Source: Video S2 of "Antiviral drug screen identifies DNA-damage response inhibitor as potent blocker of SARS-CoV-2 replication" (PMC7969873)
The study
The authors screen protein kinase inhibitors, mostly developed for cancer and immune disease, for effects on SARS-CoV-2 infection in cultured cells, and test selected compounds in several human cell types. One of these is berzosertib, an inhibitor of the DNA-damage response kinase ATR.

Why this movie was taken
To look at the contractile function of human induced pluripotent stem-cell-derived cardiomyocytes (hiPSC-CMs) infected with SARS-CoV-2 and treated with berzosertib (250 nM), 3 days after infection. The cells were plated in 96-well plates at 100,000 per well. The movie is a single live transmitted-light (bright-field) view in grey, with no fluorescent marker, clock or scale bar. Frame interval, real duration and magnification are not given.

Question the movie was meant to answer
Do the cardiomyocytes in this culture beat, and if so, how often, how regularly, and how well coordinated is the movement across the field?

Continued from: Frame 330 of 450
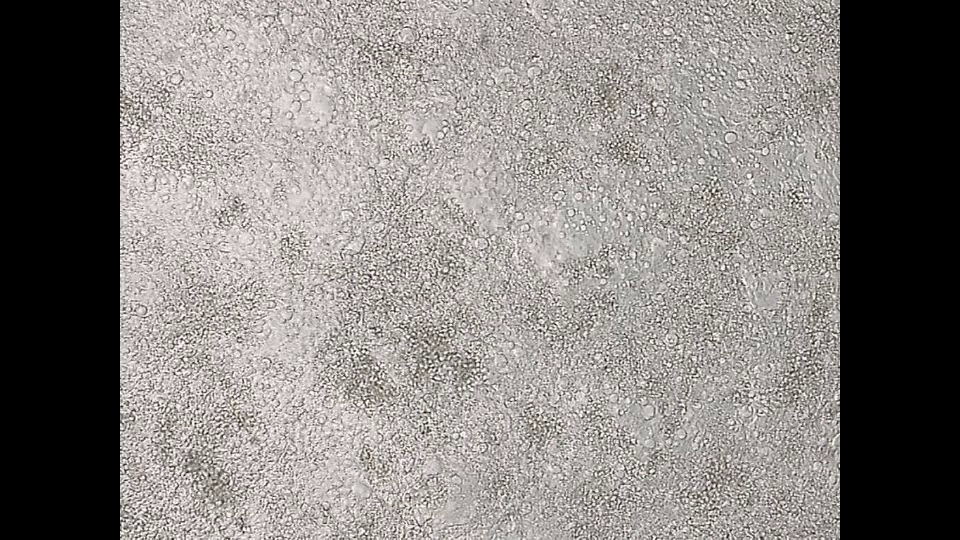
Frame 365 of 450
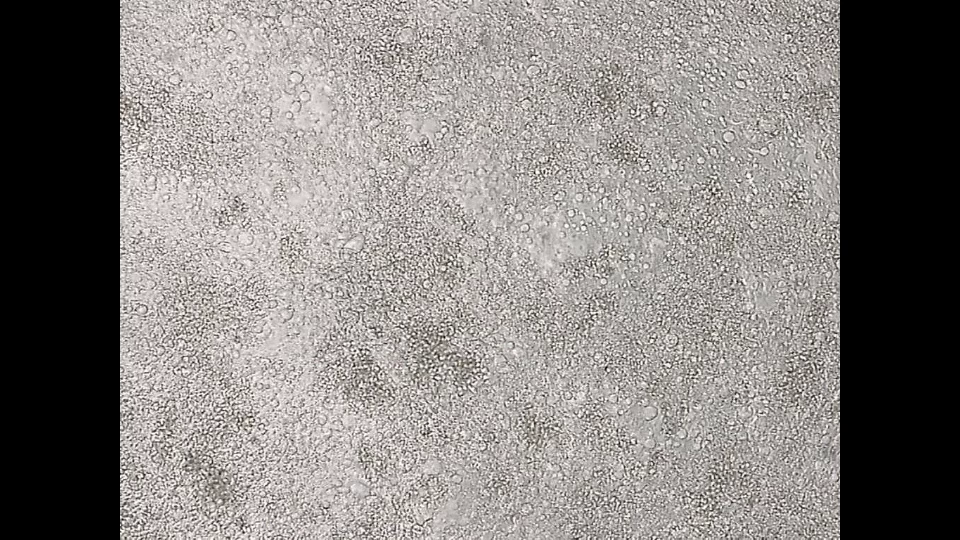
The cardiomyocyte sheet relaxes from its eighth beat, rests, and begins its ninth at the end. The later displacement peaks around frames 331-333 and has mostly gone by frame 338, and the angular body beside the central thick patch has recovered its broad outline by then. From about frame 342 to frame 363 the myocytes lie still, awaiting the next depolarisation.

At frame 365 three-quarters of the field is already displaced in the pattern of an early pull. Bodies on both upper flanks shift one way while much of the lower sheet shifts the other, because many small groups shorten at once and each draws its own surroundings inward. The thick patches lose grain for the same reason, that they are in motion. The start comes 43 frames after the last. The pause is as complete and the restart as sudden as before, so the pacemaker keeps time and the sheet follows each impulse without a dropped beat.

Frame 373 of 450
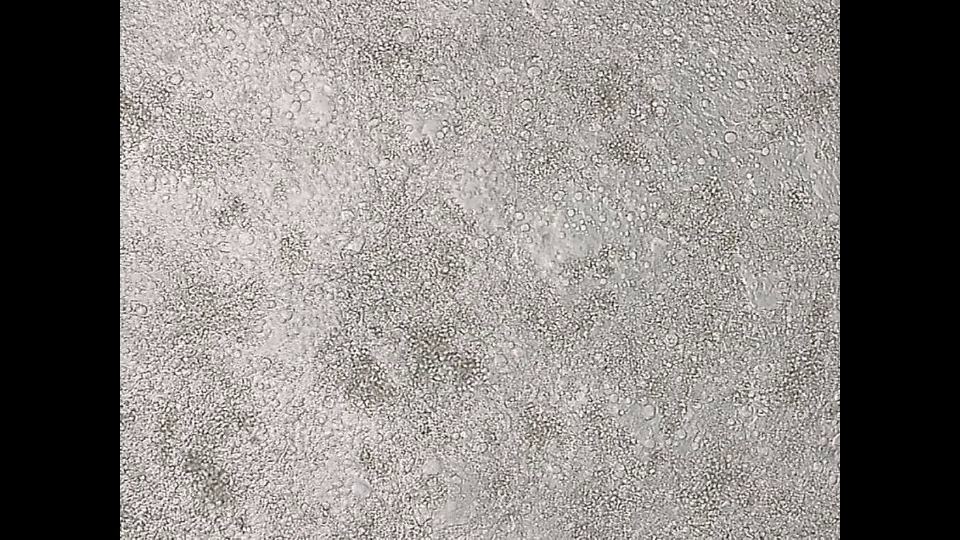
The cardiomyocyte sheet carries its ninth beat from the early pull into the reversal. The pull peaks near frames 367-368 and dies back at about frame 370, and by frame 373 the later displacement is established over more than four-fifths of the field. The angular body beside the central thick patch turns into a smaller triangle during the change of direction, and bodies on the upper flanks and in the lower sheet reverse with it.

The softened grain at frame 365 and the shrunken outline a few frames later are therefore two stages of one beat: shortening of the first myocyte groups, then shortening of others that stretch them. The starts remain 41-43 frames apart, about 43 per minute if playback is real time at 30 frames per second. The beat is sheet-wide in recruitment, but its mechanical output is modest, because groups pulling at different moments and in different directions partly cancel one another. The recoil has not yet followed.

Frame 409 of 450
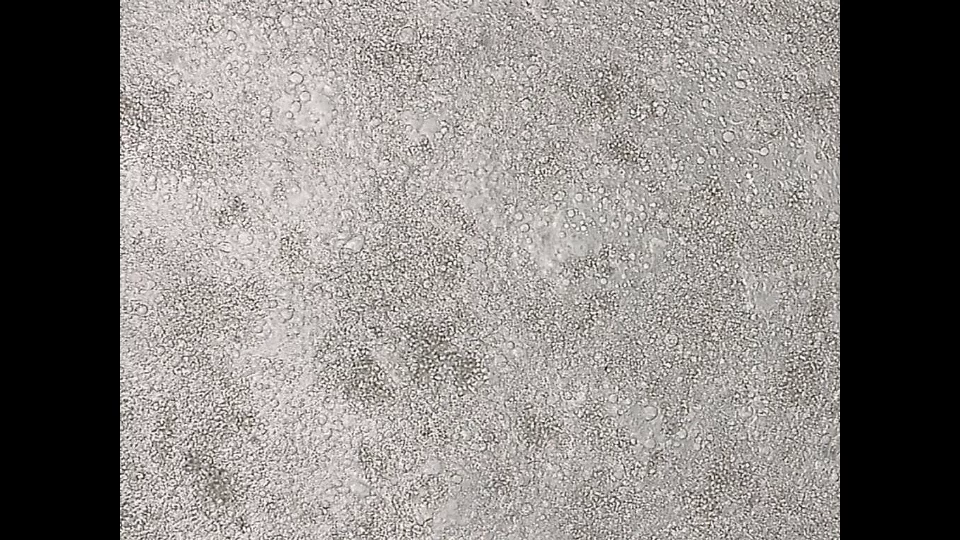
The cardiomyocyte sheet finishes its ninth beat, rests, and is at the height of the early pull of its tenth when the interval ends. The later displacement peaks near frame 376 and is mostly over by frame 381; the angular body beside the central thick patch broadens again as the layer recoils. The myocytes are quiet from about frame 385 to frame 405.

The next pull begins at frame 407, 42 frames after the last, and at frame 409 nearly nine-tenths of the sheet is displaced, typically by about 6% of a rounded body's diameter and in places by a fifth. Grain softens over both upper and lower patches because the whole field is moving, which shows excitation reaching all of it. Upper flanks and lower sheet move in different directions, as they do at this stage of every beat. Rhythm, size and pattern are all unchanged from the beats before, so the culture shows no failing conduction or weakening over this record.

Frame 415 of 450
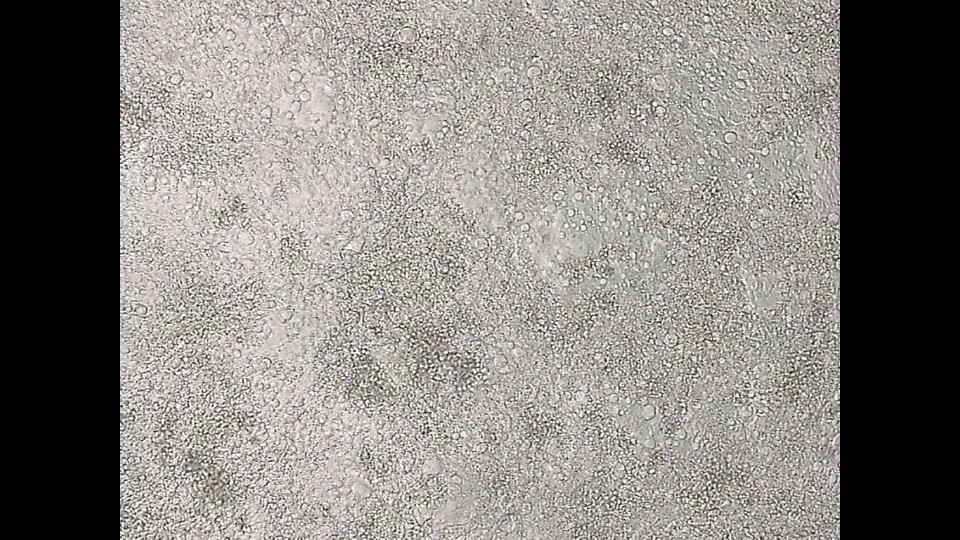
The cardiomyocyte sheet turns from the early pull of its tenth beat toward the later displacement. The pull is near its greatest from frame 409 to about frame 411, falls back at frame 413, and by frame 415 the reversed pattern is emerging. The angular body beside the central thick patch is still broad and swung outward at first, narrows to a triangle around frames 412-413 and ends smaller and slightly lower, as the tissue below it changes direction.

Bodies on both upper flanks, in the lower sheet and near the upper pale area all take part, and about four-fifths of the field is still displaced at frame 415. The changeover is gradual over several frames, which suits calcium rising and falling in overlapping myocyte groups rather than a sudden slip of the sheet. The thick lower patches again move without drawing together, so they are carried or slightly stretched by others. The recoil is still to come.

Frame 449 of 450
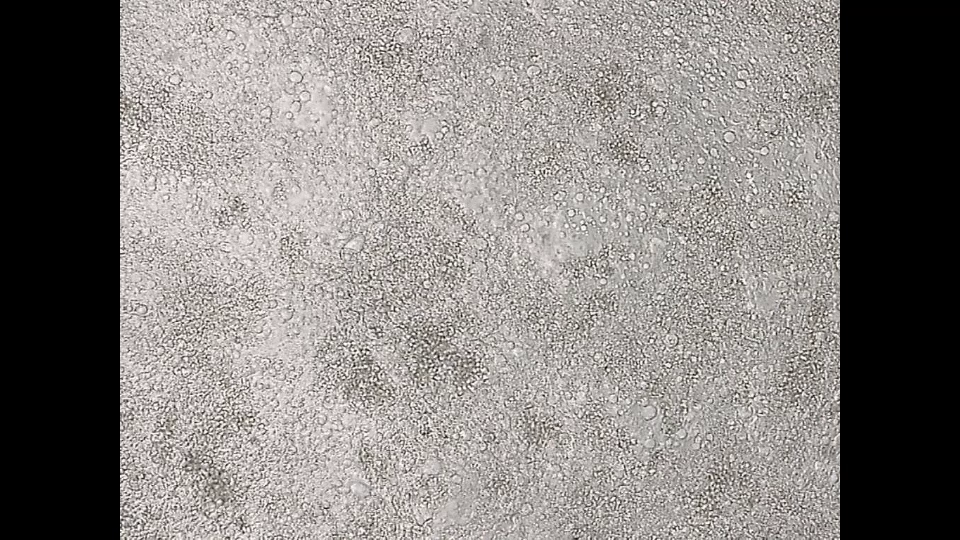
The cardiomyocyte sheet completes its tenth beat, rests, and starts an eleventh as the movie ends. The later displacement is greatest near frame 420 and has mostly gone by frame 424; the angular body beside the central thick patch recovers its clear outline, and the sheet lies still from about frame 428 to frame 448. At frame 449 about half the field is already displaced in the early-pull pattern, exactly on schedule, so the loss of grain there marks a real new beat caught at its start.

Overall, the culture beats regularly and across the whole field. Eleven starts are 41-43 frames apart, averaging 42.3, about 43 per minute if playback is real time at 30 frames per second. Each beat lasts about 16 frames and is followed by a full pause. Movement is small, at most about a fifth of a rounded body's diameter, but its size and pattern hardly change from beat to beat. These cells keep working pacemaking, coupling, calcium cycling and sarcomeres; this movie alone cannot credit berzosertib with preserving them.

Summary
The hiPSC-cardiomyocyte sheet beats regularly, and almost all of it takes part. Ten complete beats start at frames 26, 68, 110, 153, 194, 236, 279, 322, 365 and 407, and an eleventh begins at 449. Pacemaker-like cells fire, gap junctions spread the action potential, and calcium release shortens sarcomeres that pull on joined neighbours.

Each beat has two parts. An early pull rises within a frame or two, peaks about two or three frames after the start and fades by about frame 5 or 6. A later displacement, often in the opposite direction, peaks about ten to thirteen frames after the start. The sheet is nearly back by about frame 16 and then motionless until the next beat. Frames 113, 153, 194, 236, 279, 323, 365, 409 and 449 catch the early pull; frames 118, 161, 204, 244, 287, 330, 373 and 415 catch the later part. None of these is rest, which is seen for example at frame 220. Typical displacement is about 5% of a rounded body's diameter, and the largest about a fifth. The sheet stays attached throughout.

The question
The cardiomyocytes do beat. Intervals are 41-43 frames, averaging 42.3, with a standard deviation of 0.6 frame: about 43 per minute if playback is real time at 30 frames per second, with the true rate unknown. The pattern and size of movement are nearly identical from beat to beat, with no dropped, extra or alternating beats. The compression refresh recurs every 30 frames and cannot produce this rhythm.

Recruitment is coordinated: about four-fifths of the field is displaced at the start of each beat. The lower sheet leads the upper by a fraction of a frame, which could be a conduction wave or line-by-line camera readout. Shortening itself is less uniform, since different groups shorten early and late. The companion culture, probably the infected one without drug, is sparser, with clumps and flat, thin areas. It beats about every 83 frames, and only about three-tenths of it moves as far as four-fifths of this one does. That contrast fits better function here, but which movie had the drug is inferred from file order, and with one well of each and no uninfected control it cannot show that berzosertib preserved beating.

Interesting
1. The direction reverses within every beat. Foci that shrink early by 1-3% are often stretched later, while others shrink. Groups with faster and slower contraction may share one trigger; other sheets also start contracting at several sites with different delays [PMC7511828]. I have high confidence in the reversal and low to moderate confidence in its cause; tilt or thickening out of the focal plane could add to it. Calcium and voltage imaging with motion tracking would test it.

2. The thick patches move as far as the rest, but the two lower ones shift past each other and stretch slightly in the early pull instead of drawing together. They may be rich in non-myocytes, damaged myocytes or late-contracting ones; that is a guess. Troponin T, a fibroblast marker and viral nucleocapsid staining, paired with calcium imaging, would separate these.

3. Rounded bodies move with the sheet and return to the same places after each beat, so many are tethered rather than loose. They could be dying cells still joined to beating neighbours, or blebs. Viability dye, cleaved caspase-3 and nucleocapsid staining in infected and uninfected wells, with and without drug, would identify them.

